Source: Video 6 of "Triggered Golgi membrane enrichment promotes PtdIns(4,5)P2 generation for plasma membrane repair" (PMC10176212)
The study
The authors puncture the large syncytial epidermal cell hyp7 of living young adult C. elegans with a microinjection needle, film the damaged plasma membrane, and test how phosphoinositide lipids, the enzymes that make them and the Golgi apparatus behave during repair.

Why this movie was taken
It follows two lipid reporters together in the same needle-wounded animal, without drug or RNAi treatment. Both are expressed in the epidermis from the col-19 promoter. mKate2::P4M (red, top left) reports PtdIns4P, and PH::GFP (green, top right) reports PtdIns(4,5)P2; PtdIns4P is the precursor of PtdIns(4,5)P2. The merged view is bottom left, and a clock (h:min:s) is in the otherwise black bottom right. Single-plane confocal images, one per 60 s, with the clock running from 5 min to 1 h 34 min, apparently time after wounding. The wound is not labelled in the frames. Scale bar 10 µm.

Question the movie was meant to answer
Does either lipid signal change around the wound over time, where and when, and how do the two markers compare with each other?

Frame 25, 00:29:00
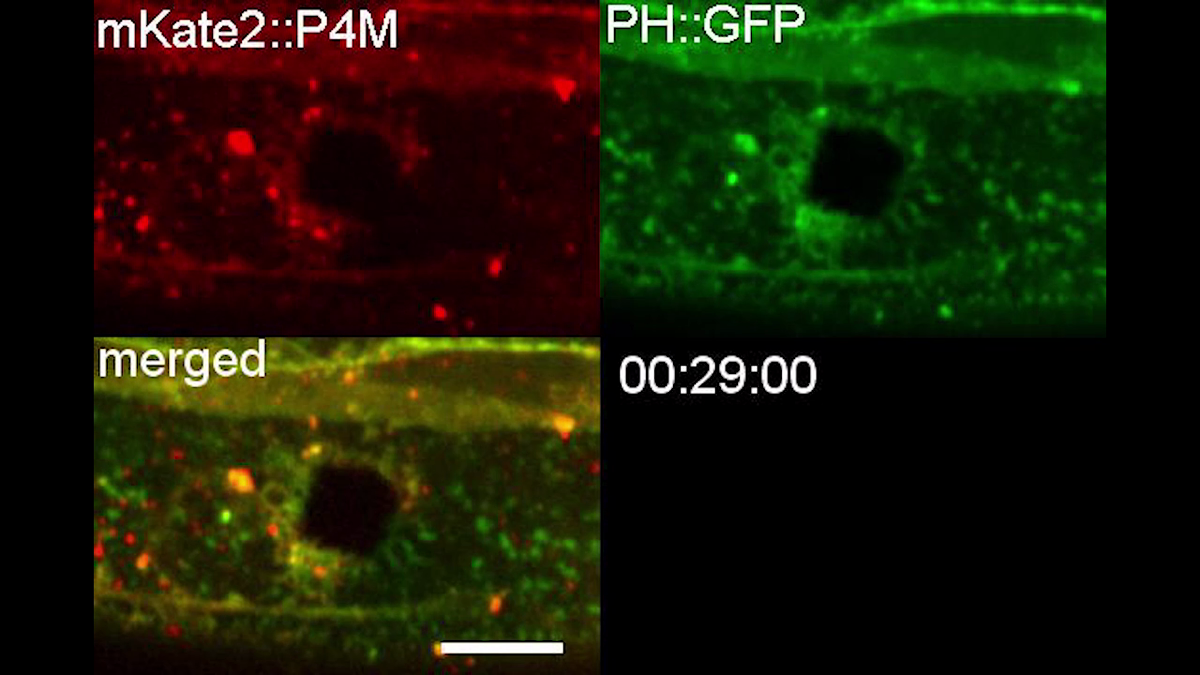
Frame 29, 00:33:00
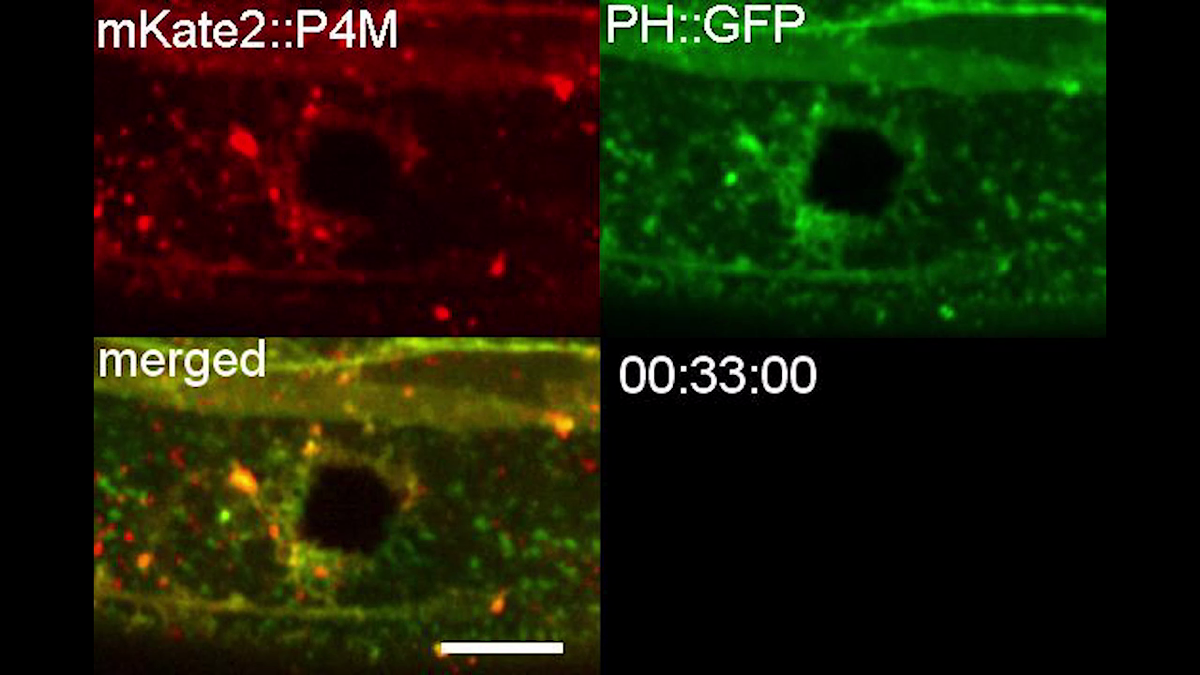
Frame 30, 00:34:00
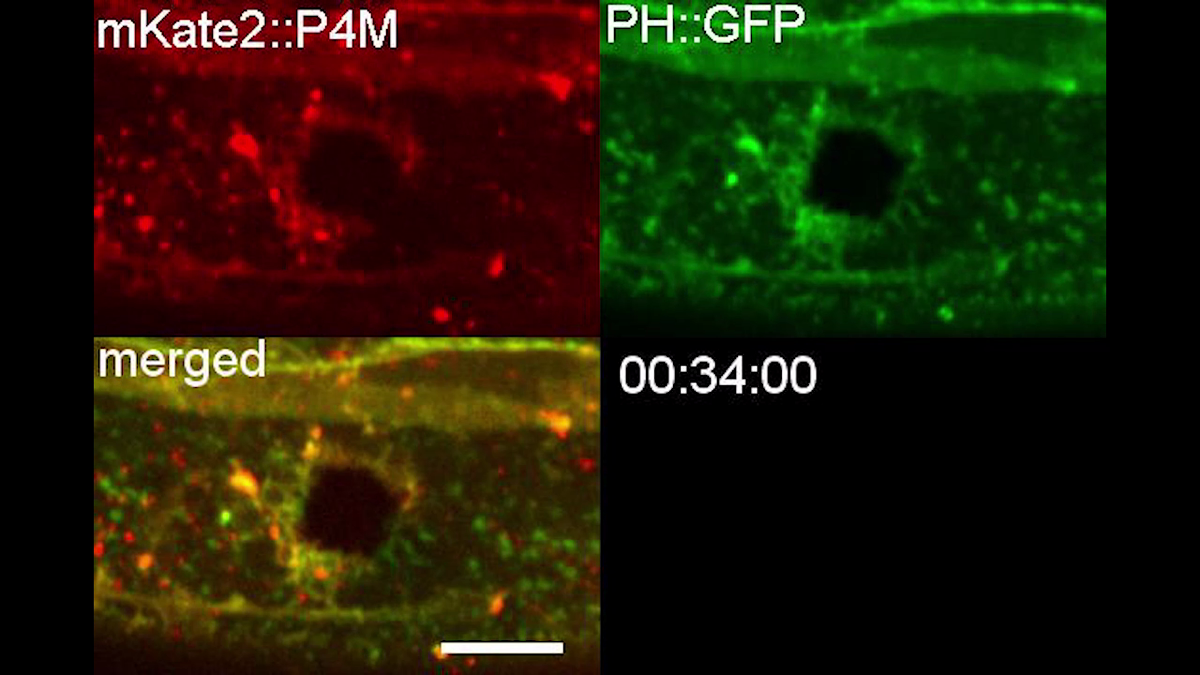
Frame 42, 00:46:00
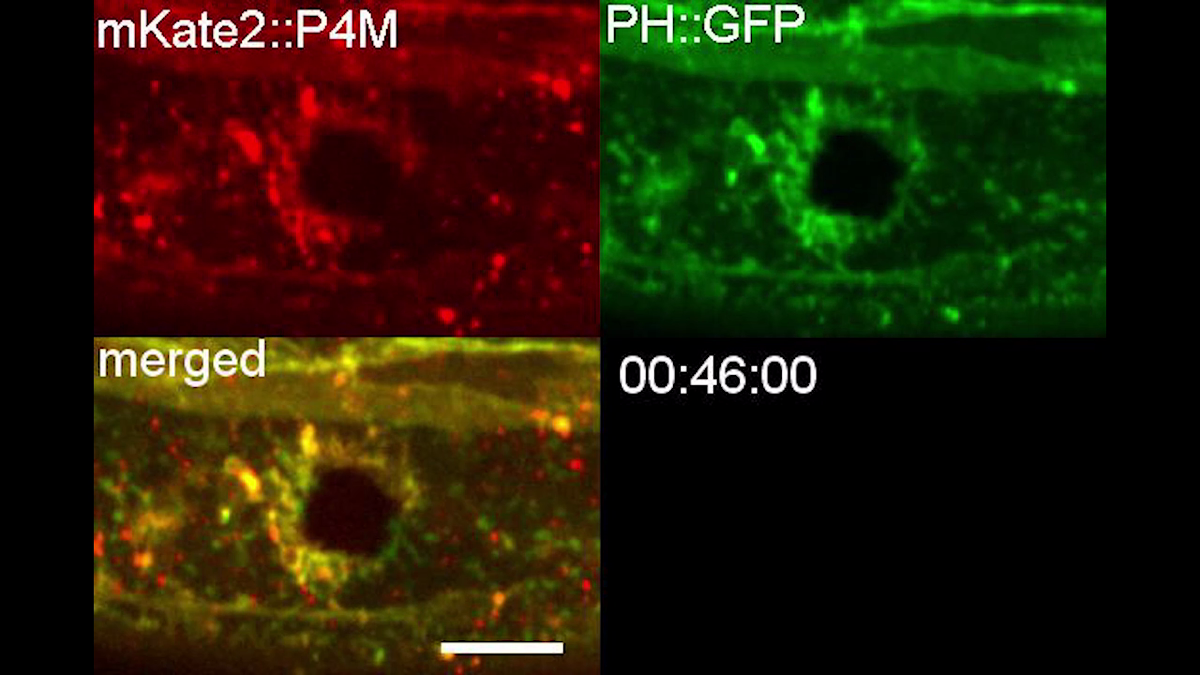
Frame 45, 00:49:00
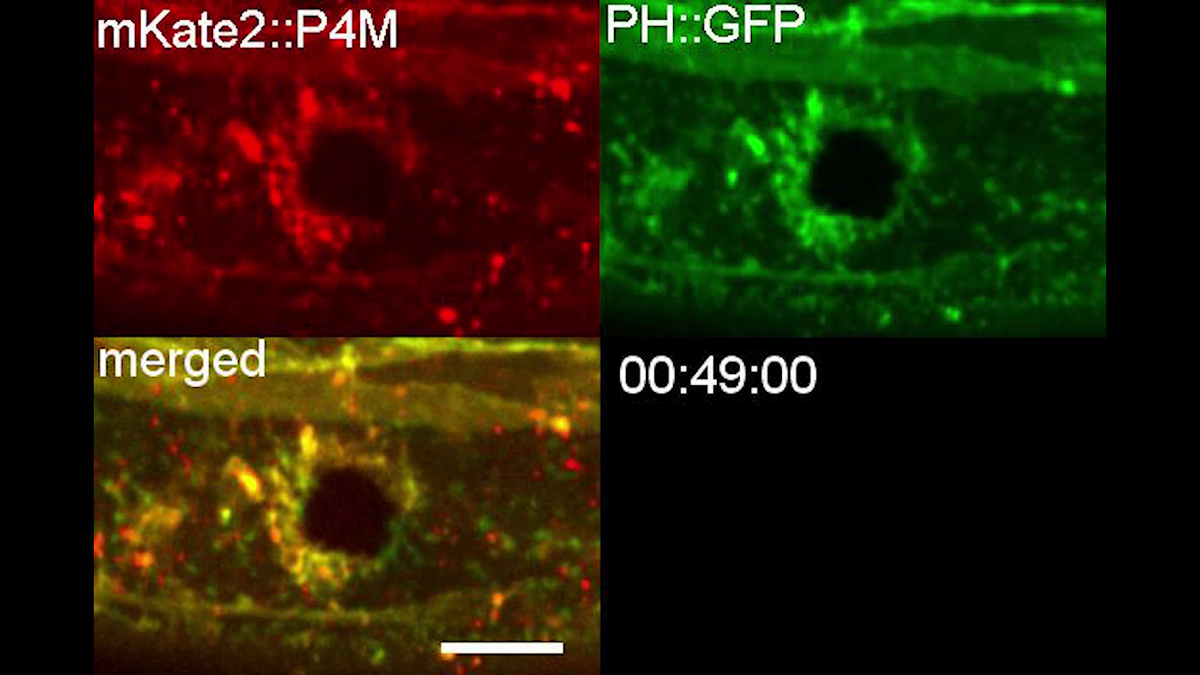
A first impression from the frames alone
A body rich in both lipids points at the wound, bridges to the collar and stays attached without emptying. The frames show a compact body near the flank become tapered toward the wound by about frames 27-29. It lengthens, then from about frame 54 the gap to the rim fills. By frames 62-70 it is joined to the rim by a bridge about as bright as the rim in both channels. It keeps its outer end to frame 90, so it does not behave like a vesicle that fuses and collapses. Inference: it could be a membrane reservoir passing lipid slowly through a neck, a Golgi-derived or endosomal element tethered to the rim, or an infolded plasma-membrane sac. The notes report similar bodies in a second animal.

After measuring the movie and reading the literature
A lipid-rich body becomes joined to wound rim
In two films of needle-wounded worm skin, a blob rich in two membrane lipid markers beside the wound becomes linked to the bright collar around it and stays visible there, although one optical plane cannot show that the membranes are truly continuous.

The decisive tests cannot be run here: these are single-plane films with no Golgi or endosome marker beside the two lipid reporters, no bleaching of body against neck, and no check of unwounded animals.

A needle wound in worm epidermis is gradually ringed by a collar carrying PtdIns4P and later PtdIns(4,5)P2. In this movie one body outside the collar becomes joined to it in the image. The same happened to one body in Video 7. That is 2 of 3 bodies examined, in 2 animals; a third body, also in Video 7, was not seen to separate and rejoin.

The body's history starts before the first reader's window. At frame 1 it is a red PtdIns4P-reporter spot 5.7 um from the wound edge, with little green. Green area appears at frame 16 and reaches 2.4 um2 at frame 19, while wound-side green is no higher than elsewhere. Red is different: a faint wound-side excess is there from frame 1, so an early link cannot be excluded. A strand is clear in green at frames 27-29 but marginal in red. The bridge then fills: from frame 54 to 70 the weakest wound-side point rises from 65 to 154 in red and 81 to 139 in green, with no red display step in that window.

Other parts of the description are weaker. The long axis is mostly 20-36 degrees off the wound centre. Part of the red lengthening coincides with display steps. Persistence is supported because the outer end stays put, but 'without emptying' is not shown: pixels are clipped, and area falls 17-24% while the bridge fills, possibly because the body shifts across my cut.

In Video 7 a body appears by 25-27 min, grows about fourfold in green, sends a stalk to the collar around frames 75-87 and remains club-shaped. Its reporters appear nearly together, so red-before-green is 1 of 2. It may begin on a faint arc from the collar. Video 2 clubs look attached from the start; Videos 3 and 10 give no clear equivalent.

An internal compartment that ripens and joins the collar is my best guess (45%), resting on the paper's Golgi and PPK-1 data. A plasma-membrane sac linked from the start, or simple overlap, remains open. The paper already reports the lipid order and enlarging vesicle structures at wound level, and its Fig. 1D crops this body. What is left as new is a small body-level detail: an instance of a known mechanism.

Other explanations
1. Infolding or blind sac of plasma membrane linked to the rim, partly out of plane, from the start (about 30%). For: V2 clubs attached throughout; early red excess on the wound side in V6 and V7; V7 faint arc; infolded membrane in the Fig. 5N model. Against: the V6 body has almost no green at f1 and sits 5.7 um from the wound edge.
2. Overlap without joining: a widening collar meets an independent body (about 20%). For: rim brightness rises over the movie, single plane, green maxima of 45-56 in other directions at f52-56. Against: narrow stalk in V7.
3. Display or focus artefact (about 5%). For: red offset steps and clipping. Against: they fall outside the bridging window, green has no comparable step, and V7 repeats the joining.
Across readings 1 and the best explanation, a reservoir slowly passing lipid through a neck is neither supported nor excluded: total body content is clipped and area changes are confounded.

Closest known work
Nearest opened: PMC10176212 (source). Same markers, same P4M-before-PH order at wound level, Golgi-derived membrane and large vesicle structures at the wound. Left as new: only the tracked joining and persistence of individual off-rim bodies (2 of 3 bodies), and greening of one of them off the rim (1 of 2).
PMC13762749 (opened by keyword only): ESCRT-III assembly at the wound perimeter, tension recovery and vesicle-mediated membrane addition; no such phosphoinositide body in the passages returned.
Seen as abstracts only, so leads and not tests: PMC7725609 (tubular endocytosis in resealing), PMC12526769 (preformed omega-profiles and a PI(4,5)P2-to-PI4P switch), PMC7043892 (wounding reorganises worm epidermal membrane domains).
Six searches returned no report of this sequence; the search covers titles and abstracts only, and Meng et al. 2020 and Wang et al. 2022 (same group) were not read.

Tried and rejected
Pointing as a real alignment: weak. Red lengthening at f31-45: partly display steps. Retention from brightness: not measurable because of clipping. My earlier statement that area does not fall: withdrawn; it falls 24% in red and 17% in green from f50 to f62. My earlier statement that nothing stands out on the wound side at f13-22: withdrawn for red and for f22. V7 segmentation merged with the collar after f79 (red) and about f97 (green); replaced by rays, whose start point sits on the search-window edge from f99, so only f51-95 is relied on. V7 wound centre was set by eye, so no V7 angle is claimed. The V6 reference spot lay at its window edge, so no absolute migration is claimed. V10 stalked TGN-38 spot as proof of Golgi identity: rejected.

